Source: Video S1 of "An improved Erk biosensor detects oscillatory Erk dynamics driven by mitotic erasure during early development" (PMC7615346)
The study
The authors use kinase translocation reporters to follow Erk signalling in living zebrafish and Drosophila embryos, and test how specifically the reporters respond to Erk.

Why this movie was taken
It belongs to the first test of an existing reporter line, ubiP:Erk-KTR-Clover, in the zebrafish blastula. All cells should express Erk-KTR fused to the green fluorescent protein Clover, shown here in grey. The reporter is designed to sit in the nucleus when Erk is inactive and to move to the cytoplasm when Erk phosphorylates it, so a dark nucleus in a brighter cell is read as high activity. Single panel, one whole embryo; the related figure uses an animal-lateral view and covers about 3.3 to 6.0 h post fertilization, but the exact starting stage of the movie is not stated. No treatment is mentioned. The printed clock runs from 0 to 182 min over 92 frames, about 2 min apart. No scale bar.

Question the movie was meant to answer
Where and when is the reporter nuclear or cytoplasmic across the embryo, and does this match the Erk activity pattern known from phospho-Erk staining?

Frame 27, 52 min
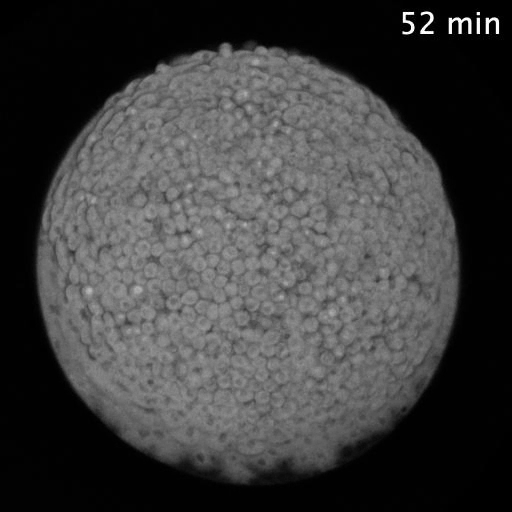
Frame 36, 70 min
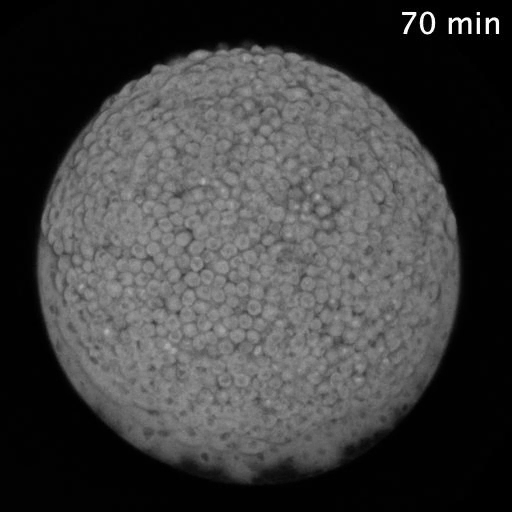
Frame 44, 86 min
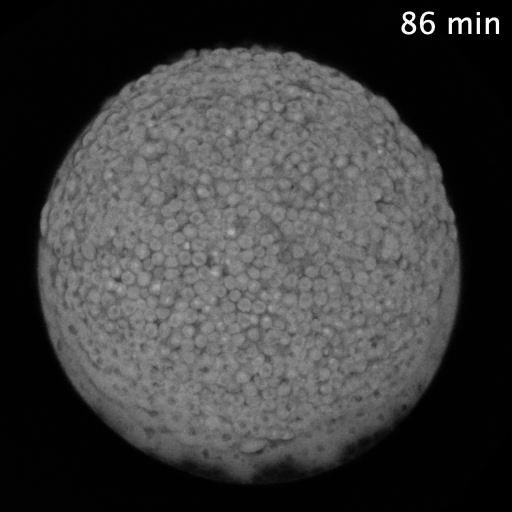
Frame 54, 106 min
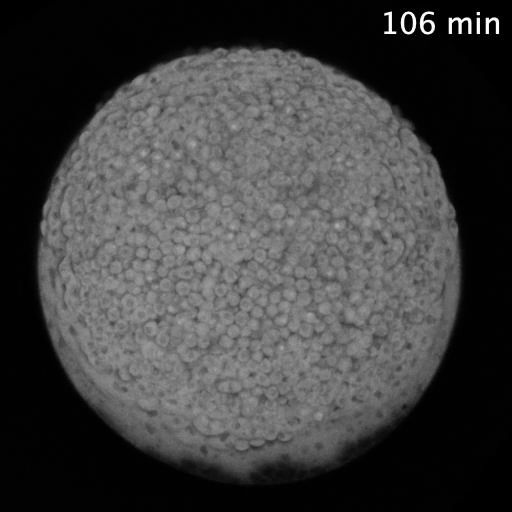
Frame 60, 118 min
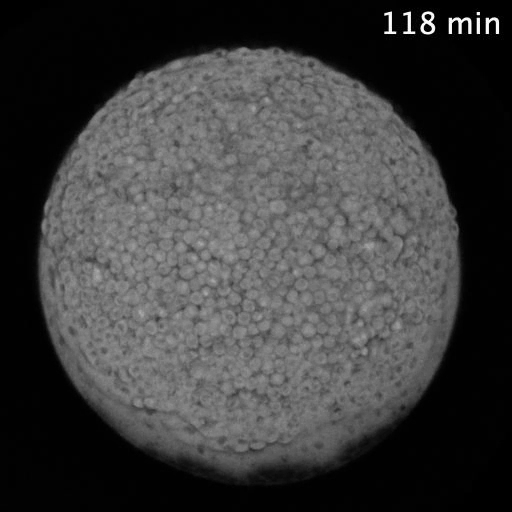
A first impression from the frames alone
Reporter floods the nucleus at mitotic entry, when the proposed export kinase should be at its peak. Seen: a marginal cell has a dark nucleus at 70 min, a very bright nuclear spot at 72 min, even filling at 74-82 min, then two lit daughter nuclei at 86 min that dim by 90 min. Its neighbour flashes at 76 min and pinches at 90-92 min. Known: Cdk1 activity rises into mitosis, so a reporter exported by Cdk1 should be most excluded just before envelope breakdown. Inference: the flash is hard to explain by Cdk1 phosphorylation alone. Simple leakage through an opening envelope should at most equalise the compartments, unless the former nuclear space, free of organelles and yolk, holds more soluble protein per volume. Export may also stop at prophase before the envelope opens. The bright flash and the dimmer post-division import would then have different causes, and pooling them as 'nuclear reporter' would mix them.

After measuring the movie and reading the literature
Reporter briefly fills nuclei as cells enter division
In this zebrafish embryo the Erk reporter crowds into a cell's nucleus for about two minutes as the cell starts to divide, an event already described for the same reporter, and one that export by Cdk1 alone would not predict.

What could not be tested comes first. Nothing in this movie marks DNA, the nuclear envelope or phosphorylation, and no free fluorescent protein was imaged, so the cause of the flash is inference.

The flash itself is real. In the first marginal cell the nucleus is dark until 68 min, pale at 70, very bright for one frame at 72, then even until two daughters with lit nuclei part at 86-88. The neighbour flashes at 76 and pinches at 90-92. The movie holds 169 such one-frame bright events against a single dark one. Lined up on the flash, cells stay round and evenly bright for about ten minutes; random frames at the same places show nothing. Division afterwards is clear in three cells, probable in a few more, and not seen within 20 min in several edge cells. The 'dark nucleus first' part is weaker than the first reader implied: only 46% of centres are darker than their surroundings four minutes before, no more than control, and a dark centre appears on average only in the 11 lowest, marginal events.

In Video S6, one cell with a histone marker, the reporter fills the nucleus while chromatin condenses and is dispersed a minute later. Flashes recur in S3; in S4 the count does not separate (97 bright, 215 dark). The fly movie showed none.

The first reader was right that Cdk1 export cannot explain the flash, and that leakage should only equalise. Extra room in the old nuclear space is not favoured: in Figure S7 the phospho-mimetic reporter approaches even but does not overshoot, while the normal one does. Most of the movement therefore seems to need loss of phosphate. In the last minute the non-phosphorylatable form also becomes more nuclear, by about as much as the mimetic, which leakage cannot do. That reading is by eye, with wide bands, and from the modified reporter.

As a finding it is known. The authors call it mitotic erasure and measure it in 56 cells. Mayr and colleagues saw it in 2018 with this same original reporter in zebrafish skin, and Okuda and colleagues warned that membrane breakdown may confuse such readings. What is left is small: the original reporter does it across the blastula too, and I found no discussion, in the passages read, of why a reporter said to answer to Cdk1 is nuclear when Cdk1 is established to be rising. Flashing cells away from the margin showed no exclusion beforehand, so this movie does not show Cdk1 export being overridden there. A fast control movie would settle it.

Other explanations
1. Cells moving through focus. Against: 169 bright to 1 dark, shared time course. 0.02 for the population; single events may be this.
2. Flash follows division. Against: one nucleus before and two daughters 14-16 min later in 3 cells; H2B order in 1 cell. 0.02.
3. Envelope leakage alone. For: EEE rises at -1 min. Against: leakage equalises, but the flash overshoots and the even state comes after. 0.1 as sole cause.
4. Organelle-free nuclear volume holding more soluble protein. For: tetrameric GFP concentrates in the worm nuclear volume at breakdown. Against: EEE does not overshoot and the KTR is almost even at 0 min and M. 0.1 as main cause. Free Clover, the direct test, cannot be run here.
5. Cdk1 export at its peak. Wrong sign for the flash. 0.03.
6. General transport change, export stopping while import goes on. For: parallel last-minute shifts of AAA and EEE. 0.35 as a real contributor, under 0.15 as sole cause; untested in the original reporter.

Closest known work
Nearest: PMC6170801 (Mayr 2018, opened at keyword passages). The same ERK-KTR-Clover construct; dividing zebrafish skin cells move the reporter to the nucleus right before cytokinesis and keep it in both daughters (Fig. 1F, Movie 2). Differs in tissue and stage and reads it as low Erk activity; the passages read do not discuss Cdk1.
PMC7615346 (source, opened): same event, same tissue, modified reporter.
PMC8175085 (Okuda 2021, opened at passages): endothelial Erk reporter nuclear-enriched in division until cytokinesis, with the caution that it may reflect membrane breakdown.
PMC11222656 (opened at passages): inert tetrameric GFP concentrates in the worm nuclear volume at breakdown.
PMC8823707 (title and abstract opening only): envelope barrier lost early in prophase, DT40 cells.
PMC9167624 (keyword search only): no match on mitotic reporter shuttling.
Left as new: only that the original reporter does it across the blastula, plus an untested puzzle about Cdk1.

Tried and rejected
A plain spot detector gave 20,228 objects, mostly cells and edges, and was replaced by a one-frame test with a dark-sign null. Focus or drift: rejected by 169 to 1. Repeated or jumping frames: frame differences steady at 3.1-4.2. Saturation rejected. Post-division origin rejected. My earlier wording that reporter 'floods' nuclei from which Cdk1 had excluded it far from the margin is dropped: those 55 events show no dark centre beforehand. S4 count went against the reading and is reported. No division rate is given, because daughters could not be followed reliably. Frame-0 height is not an unbiased size.

